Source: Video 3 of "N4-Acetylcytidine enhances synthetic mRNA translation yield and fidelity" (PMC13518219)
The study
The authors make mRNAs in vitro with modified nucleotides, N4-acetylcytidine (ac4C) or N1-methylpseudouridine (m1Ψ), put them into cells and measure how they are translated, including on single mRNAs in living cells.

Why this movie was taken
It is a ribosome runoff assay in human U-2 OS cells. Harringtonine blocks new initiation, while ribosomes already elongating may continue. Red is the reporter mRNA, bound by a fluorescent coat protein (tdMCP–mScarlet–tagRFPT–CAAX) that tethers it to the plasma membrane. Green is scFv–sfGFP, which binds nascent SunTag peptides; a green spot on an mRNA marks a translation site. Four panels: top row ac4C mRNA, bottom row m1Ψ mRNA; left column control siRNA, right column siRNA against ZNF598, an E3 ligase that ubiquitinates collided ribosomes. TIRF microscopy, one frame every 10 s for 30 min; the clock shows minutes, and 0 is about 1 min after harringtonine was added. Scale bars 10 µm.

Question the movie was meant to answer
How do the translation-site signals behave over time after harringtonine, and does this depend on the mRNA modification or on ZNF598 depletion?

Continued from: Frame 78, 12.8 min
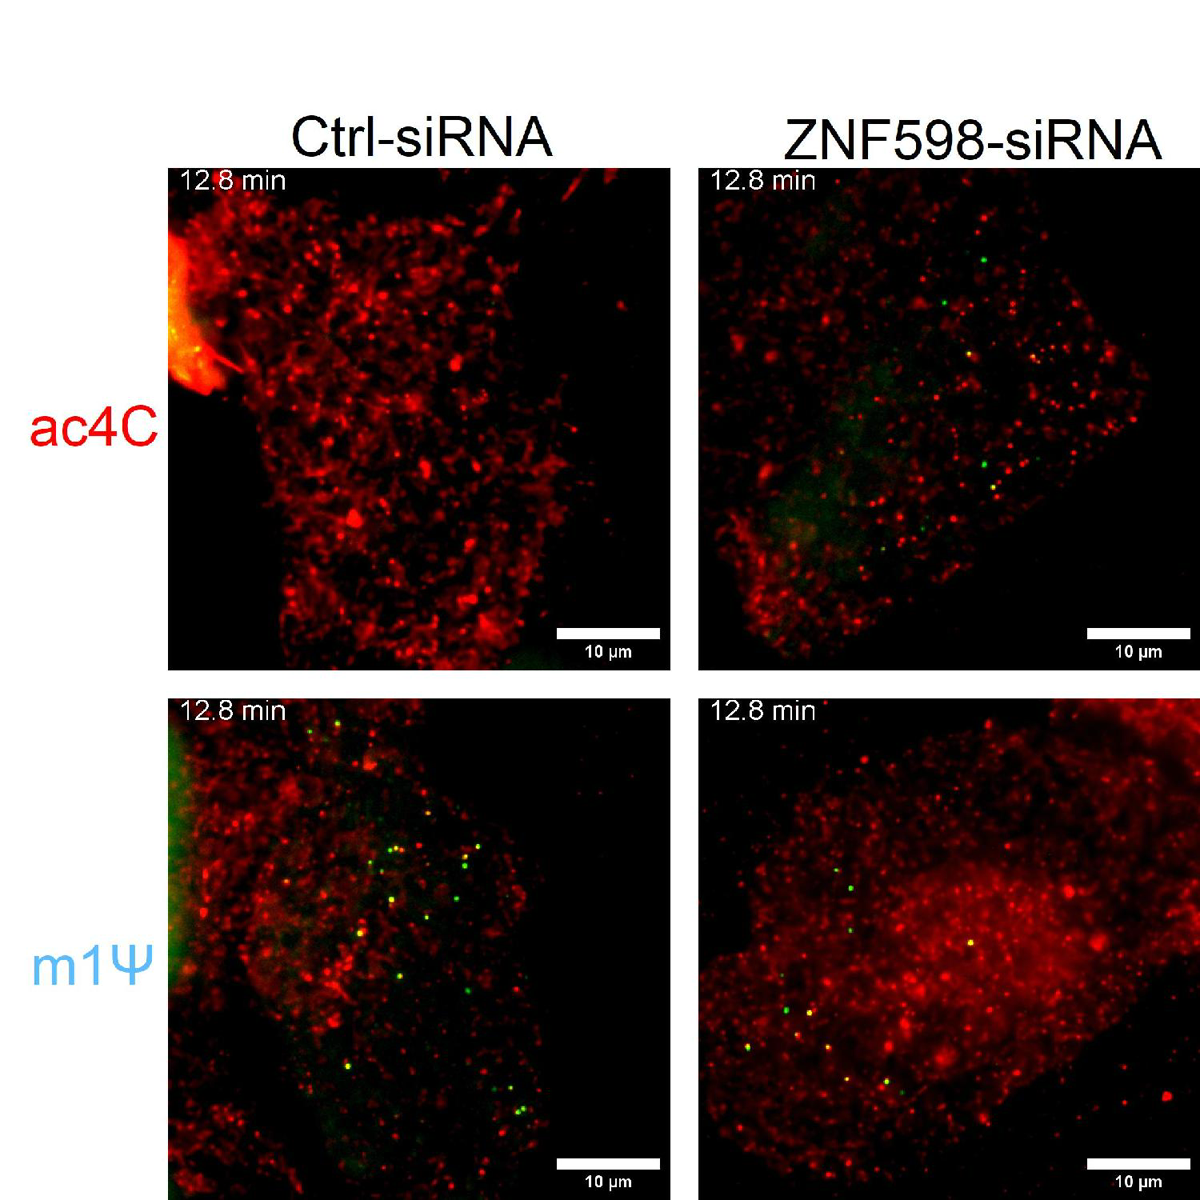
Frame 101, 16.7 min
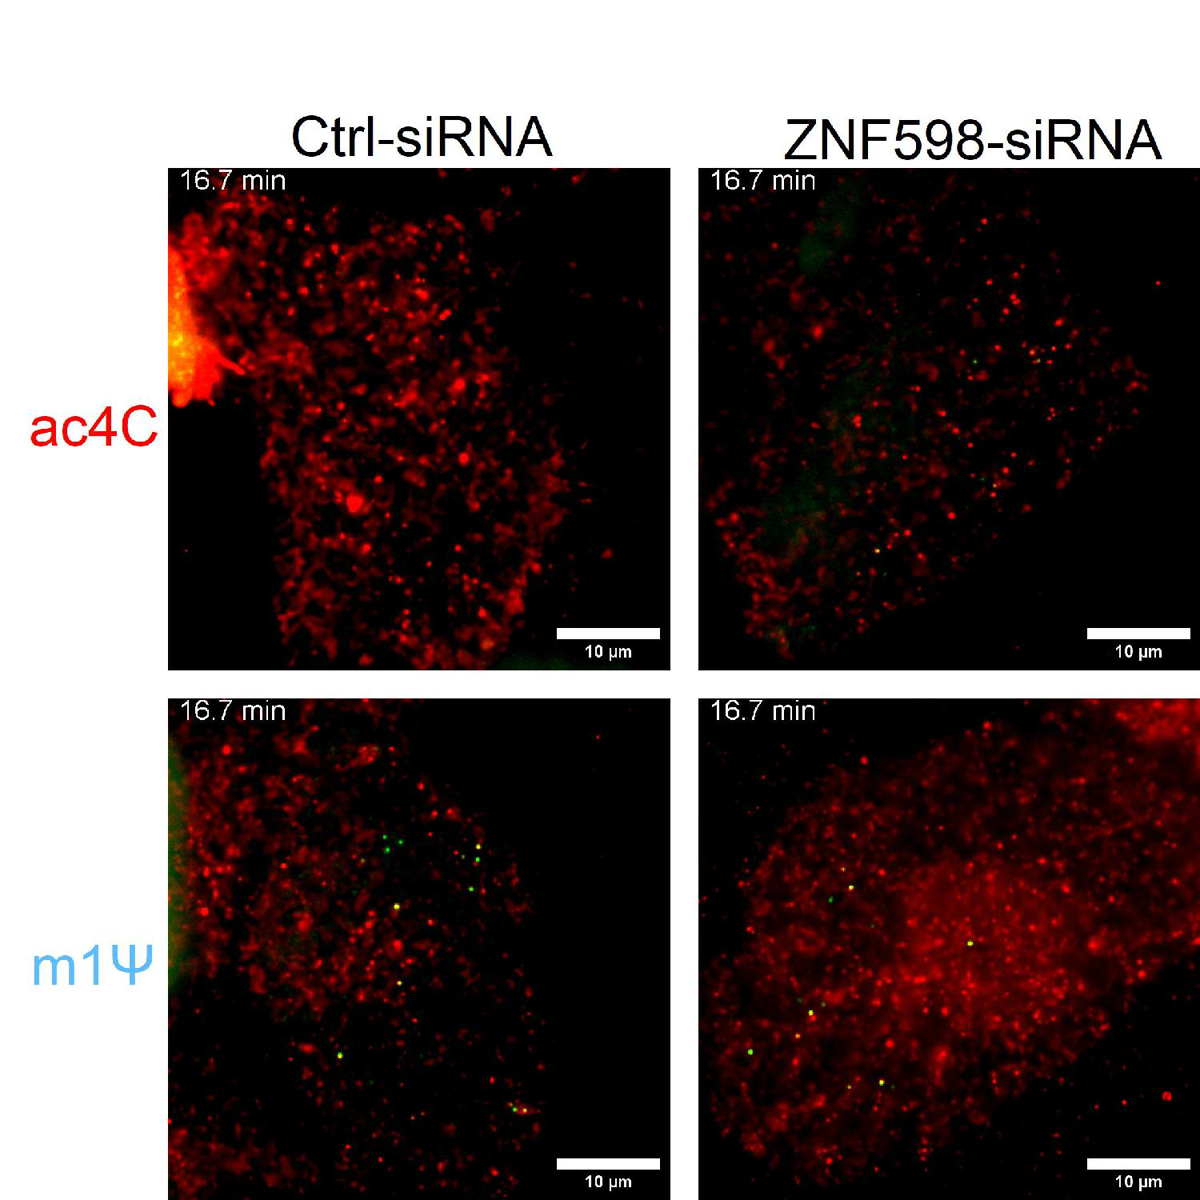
Ribosomes are now leaving m1Ψ mRNAs in the control cell in earnest, almost 18 minutes after harringtonine. It loses more than a third of its sites in this interval, and those that can still be followed carry about a third less scFv, yet several survivors remain bright on coat protein. This uneven loss suggests that chains leave some mRNAs while ribosomes linger on others, although bleaching may add to the dimming and hide the faintest sites. The m1Ψ ZNF598-depleted cell keeps most of its few sites, including the central one, which has barely moved. Persistent occupancy without ZNF598 gains some support on m1Ψ, but still from one cell with few sites.

The ac4C ZNF598-depleted cell resumes unloading: about ten scFv spots remain, most of them faint, and together they carry about half the scFv of the start of the interval. Several, including members of the tip cluster, stay in place on coat protein and may mark lingering ribosomes, while others turn up briefly and are probably freed proteins. For most mRNAs in this cell runoff therefore looks delayed rather than blocked. The ac4C control cell stays empty apart from brief, faint scFv spots that are probably freed proteins.

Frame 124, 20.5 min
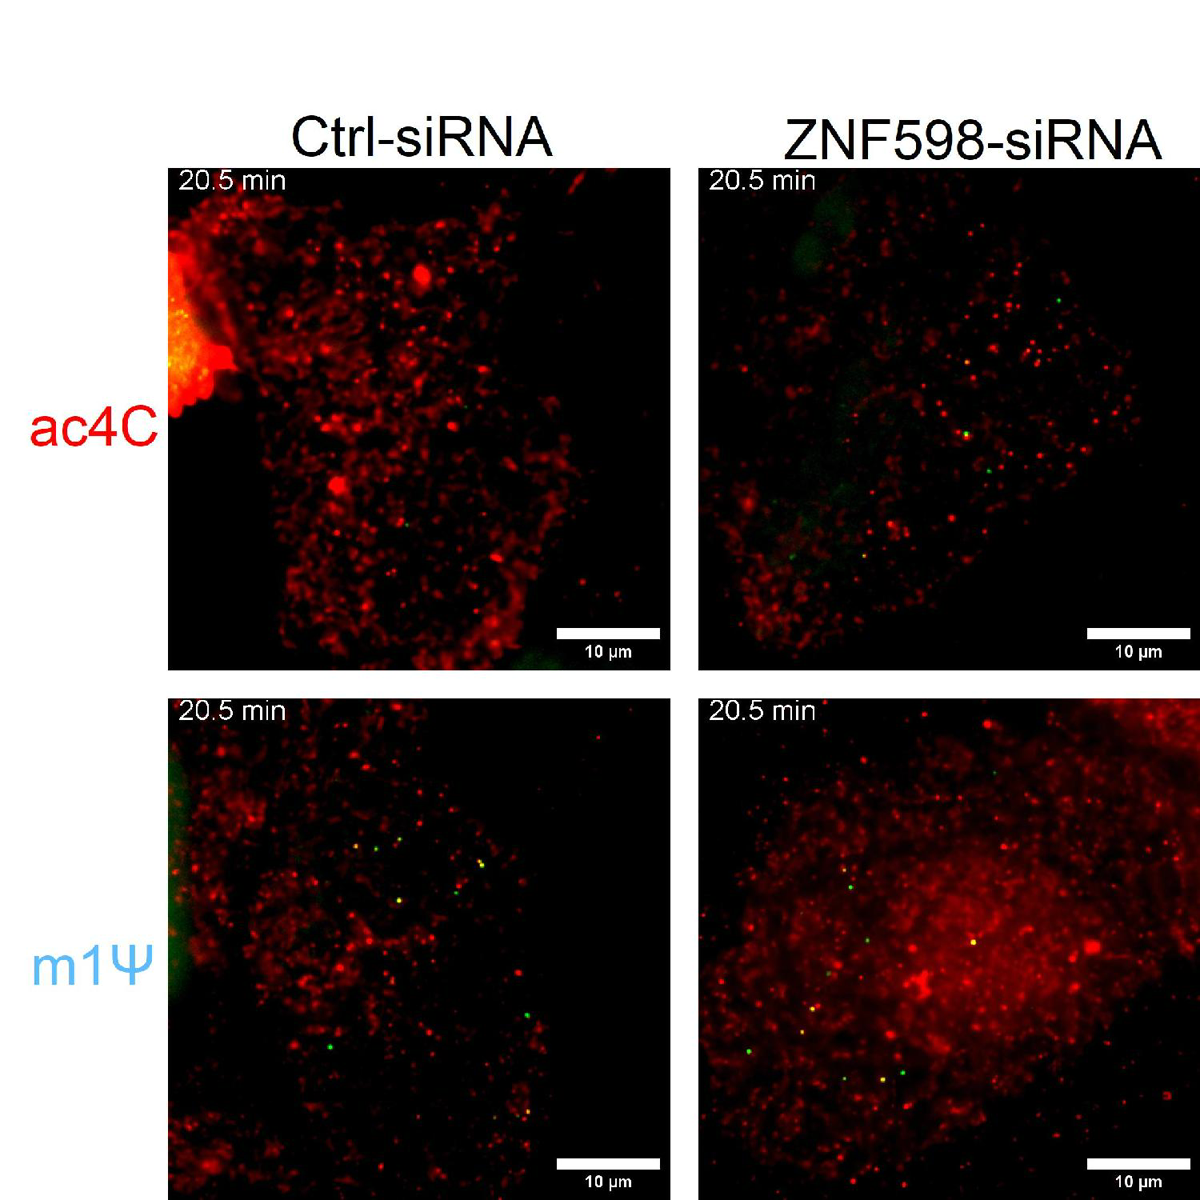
Ribosomes remain on a subset of m1Ψ mRNAs more than 21 minutes after harringtonine, but the m1Ψ control cell keeps emptying: it loses about a further third of its sites, leaving about a dozen, nearly all on coat protein and several bright near their earlier positions. Ribosomes on other reporters move at 3–5 codons per second (PMC4889334), which would clear a related SunTag reporter of 1,254 codons (PMC12436648) in about four to seven minutes, so these survivors probably carry very slow or stalled ribosomes. The m1Ψ ZNF598-depleted cell keeps its dozen or so sites, most of which can be followed throughout, including the central one on coat protein. The two m1Ψ cells are therefore diverging, as expected if ZNF598 helps to clear collided ribosomes, although few sites and bleaching limit the comparison.

The ac4C control cell remains essentially empty. The ac4C ZNF598-depleted cell changes little: fewer than ten scFv spots remain, and about half can be followed in place on coat protein. With initiation blocked, spots that newly appear there are more likely freed proteins or lingering sites moving into the TIRF field than new translation.

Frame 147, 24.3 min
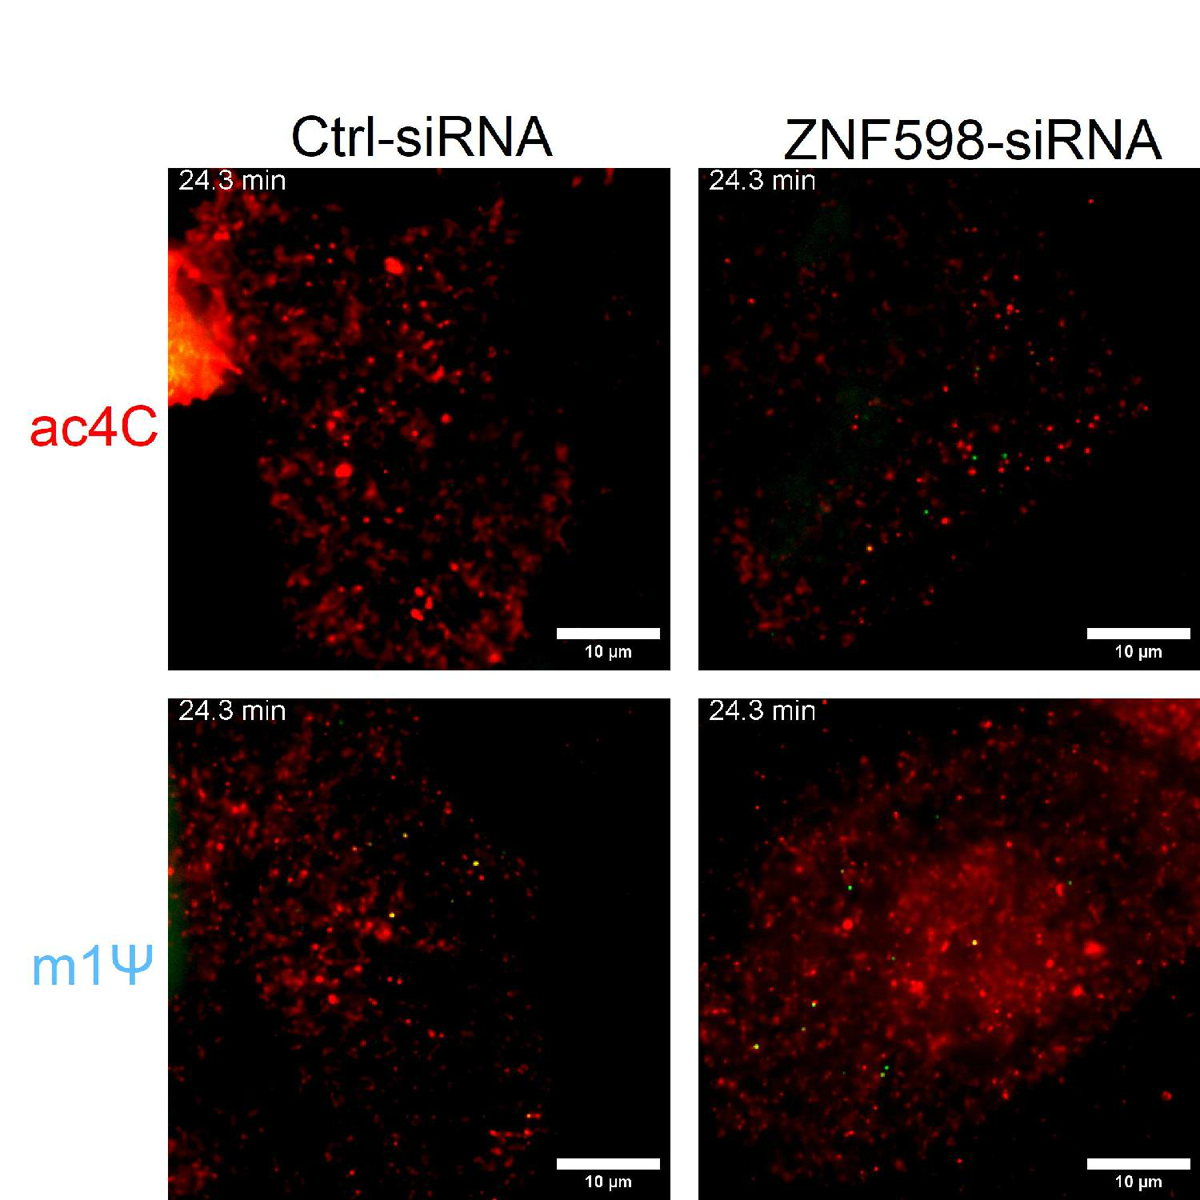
Ribosomes or their nascent chains continue to leave m1Ψ mRNAs in the control cell. Its scFv sites fall from about twelve to eight, and the survivors that can be followed carry about a third less scFv. One of its brightest sites, steady in earlier intervals, dims and then vanishes abruptly late in this one; that is too sudden for bleaching, but its coat signal was already faint, so chain release cannot be told from the mRNA leaving the membrane. The remaining sites mostly sit on coat protein, as expected for slow or stalled ribosomes on tethered mRNAs.

The m1Ψ ZNF598-depleted cell keeps nearly all its spots, including the nearly immobile central site and a pair toward one side of the cell. The two m1Ψ cells diverge further, consistent with ZNF598 helping to clear collided ribosomes, although bleaching and few sites still limit the comparison.

The ac4C control cell remains empty. The ac4C ZNF598-depleted cell shows about half a dozen faint scFv spots; at least three on coat protein, two of them in the tip cluster, stay near their earlier positions and may mark lingering ribosomes, while others shift and are probably freed proteins.

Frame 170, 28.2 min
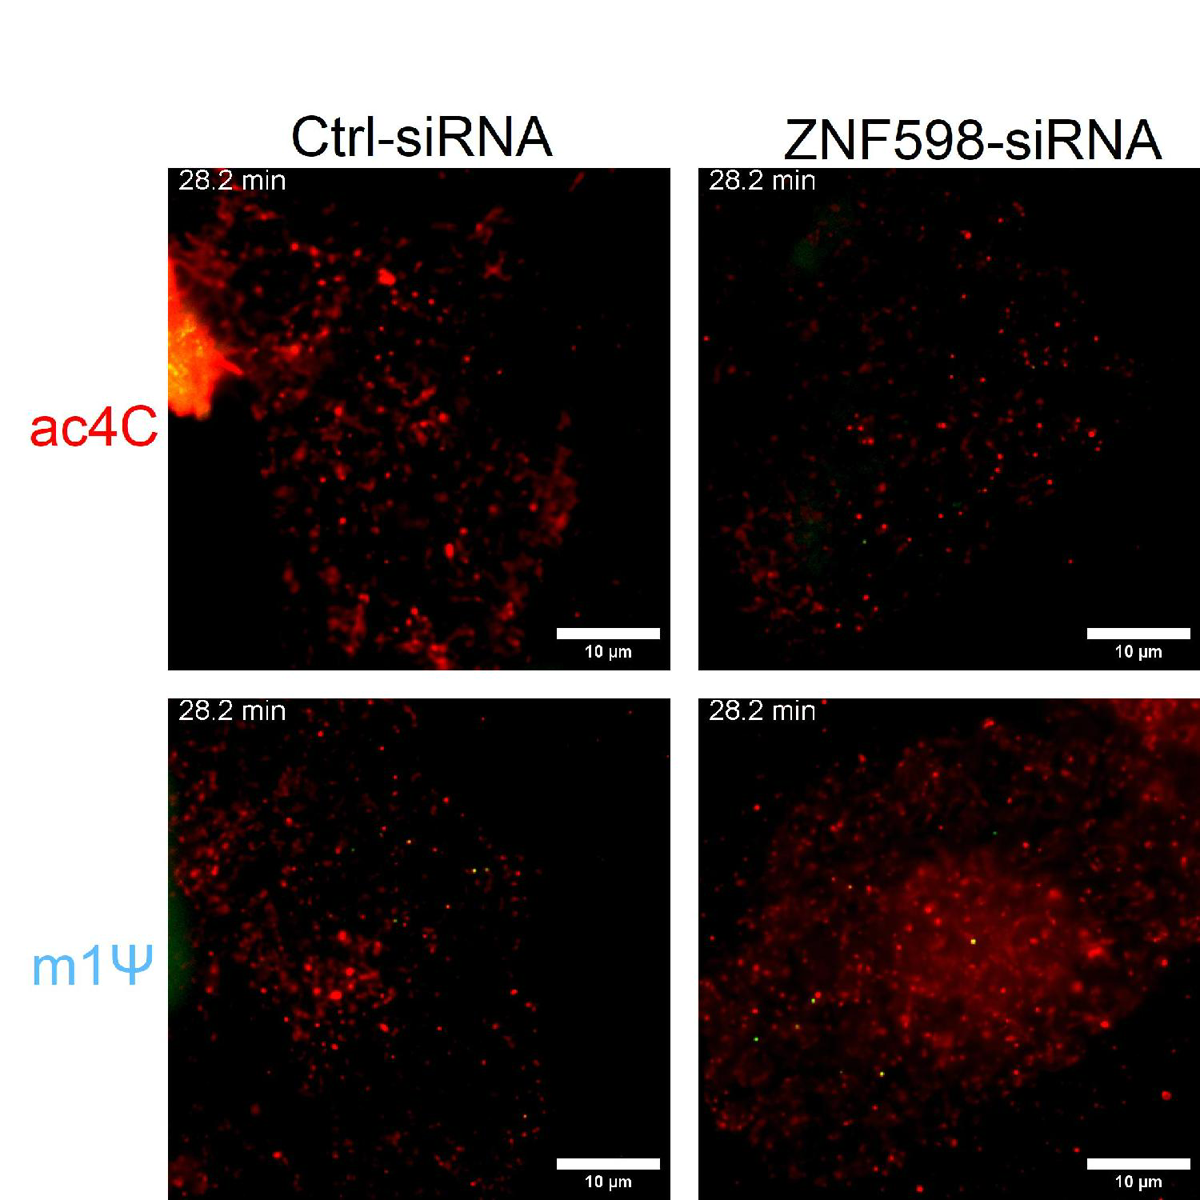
Ribosomes still hold nascent chains on a few m1Ψ mRNAs about 29 minutes after harringtonine, whereas ac4C mRNAs are almost completely unloaded. In the m1Ψ control cell the number of sites barely changes, about seven or eight, most of them on coat protein near their earlier positions, but they dim by a further third. The mid-cell site, bright in earlier intervals, falls to about a third of its signal, faster than most of its neighbours, so its chains are probably leaving late. The m1Ψ ZNF598-depleted cell now loses about a third of its spots, mainly ones with little coat protein, which may have been freed proteins. Its central site and others on coat protein stay put, as expected for stalled ribosomes on tethered mRNAs. About half of its starting sites remain, against about a sixth in the m1Ψ control cell, so the two still differ.

The ac4C ZNF598-depleted cell thins to two or three faint scFv spots at sites I suspected of lingering; the ac4C control cell stays empty. Other work found slower elongation and probable ribosome stalling on m1Ψ mRNA (PMC10764286), which could explain this tail. The modification difference is clear in these cells; a ZNF598 effect remains tentative.

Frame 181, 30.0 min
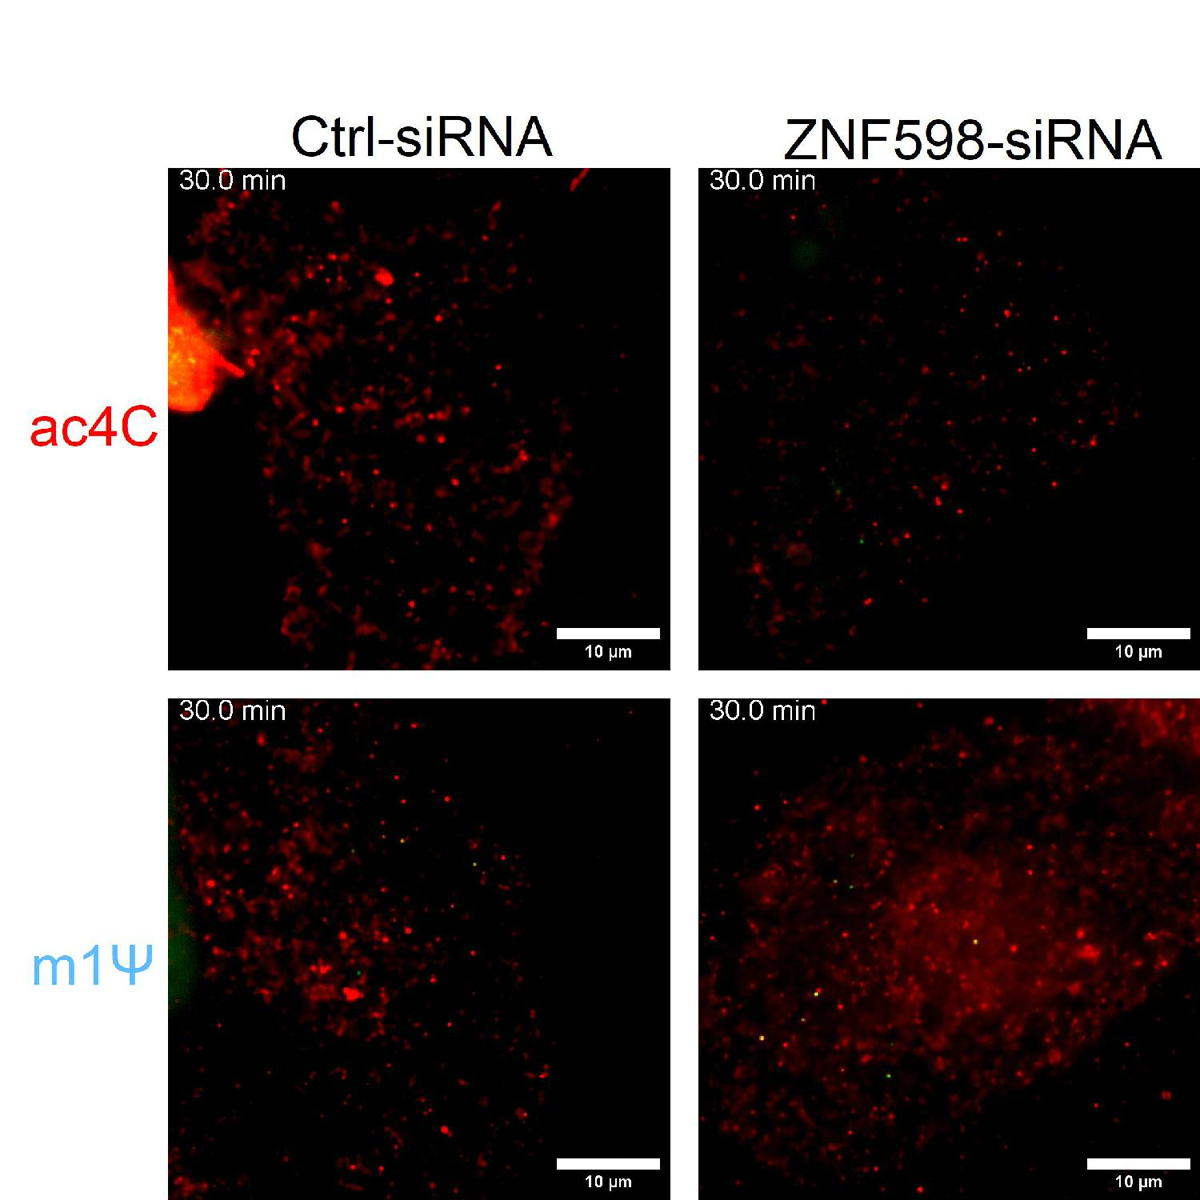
Ribosomes still hold nascent chains on a small set of m1Ψ mRNAs about 31 minutes after harringtonine, while ac4C mRNAs stay almost entirely unloaded. In the m1Ψ ZNF598-depleted cell all eight or so scFv sites persist nearly in place, including the central one, now dimmer. In the m1Ψ control cell, most of the last few sites remain near their earlier positions but are fainter, and the mid-cell spot is barely detectable at its old place. Slow release or bleaching could explain this dimming.

One persistent spot in the ZNF598-depleted cell now overlaps coat protein more clearly than before, while another loses most of its overlap. Missing coat signal was therefore weaker evidence for freed proteins than I implied.

The ac4C control cell stays empty; its ZNF598-depleted partner keeps two or three faint, nearly stationary scFv spots. One of them can be followed on coat protein from the start of the movie, so at least one ac4C mRNA probably carries stalled ribosomes. Overall, runoff is faster on ac4C than on m1Ψ. ZNF598 depletion may delay clearance on both, as expected if collided ribosomes go unrescued, but one cell per condition cannot establish that.

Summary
Ribosomes on membrane-tethered reporter mRNAs carry SunTag peptides, which scFv–sfGFP marks until the chains are released or the ribosomes are cleared. With harringtonine blocking new initiation, each site should empty as its ribosomes finish.

At 0 min all four cells hold loaded mRNAs, and they keep most sites at 1.8 min. The ac4C control cell unloads first, losing about half its sites by 3.8 min and nearly all by 9.0 min; it is essentially empty at 12.8 min. The ac4C ZNF598-depleted cell also loses many sites early, but levels off at about a dozen spots from 9.0 to 12.8 min, keeps about six at 24.3 min and two or three faint ones at 30.0 min. The m1Ψ control cell loses almost nothing until about 7 min, then empties continuously: about three-fifths of its sites remain at 12.8 min, a quarter at 20.5 min and about six faint ones at 30.0 min. The m1Ψ ZNF598-depleted cell starts with about 15 sites, keeps most until 24.3 min and ends with about eight, including a nearly immobile central one. Bleaching probably adds to the late dimming.

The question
The movie answers partly. Translation-site signal declines in every cell, but at different rates. The modification effect is clear in these cells: half the sites are gone by about 4 min in the ac4C control cell but only by about 13 min in the m1Ψ control cell. At 6.8 min the m1Ψ control sites were undiminished although diffuse scFv had fallen to a third, so bleaching is an unlikely cause; ribosomes probably elongate more slowly or stall more often on m1Ψ. Supplementary Video 1 shows the same order, though there some ac4C sites last 30 min, so ac4C cells also vary. ZNF598 depletion goes with longer-lasting signal on ac4C (6.8–24.3 min) and a larger surviving share on m1Ψ (20.5–30.0 min; at the end about half against an eighth). Earlier work found slower clearance of stalled ribosomes after ZNF598 depletion (PMC12436648), and Supplementary Video 2 shows steadier ZNF598 on one m1Ψ site than on one ac4C site. That fits collided ribosomes being rescued less often, but one cell per condition, unequal starting sites and bleaching make it suggestive only. Collisions themselves are not seen.

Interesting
First, m1Ψ mRNAs in the same control cell behave differently: some empty from about 8 min, while a few stay bright past 20 min and then lose their signal within minutes. About half of the sites are still marked near 15 min, whereas in other reporters only 5–10% of mRNAs held bright signal 15 min after harringtonine (PMC4889334). Such resistant mRNAs attract ZNF598 and may be damaged (PMC12436648). I am fairly confident of the unevenness, less of the cause. Tracking intensity on single mRNAs, then adding puromycin or depleting the rescue factors ASCC3 or PELO, would test it.

Second, most coat-protein spots lack scFv even at 0 min. They could be silent mRNAs, mRNAs already emptied, or coat protein without RNA. Coat spots are so dense that a quarter to a half of scFv spots would overlap one by chance early on, against about three-quarters that do, so overlap alone is weak proof for any one spot. Single-molecule FISH with imaging before harringtonine would separate these.

Third, coat-protein spots thin markedly by 24.3–30.0 min, most obviously in the ac4C ZNF598-depleted cell, to about a third of the start, which weakens coat protein there as evidence of retained mRNA. Bleaching is likeliest, but decay or detachment of emptied mRNAs is possible. Undrugged cells under identical illumination, less frequent imaging and timed FISH would distinguish them.

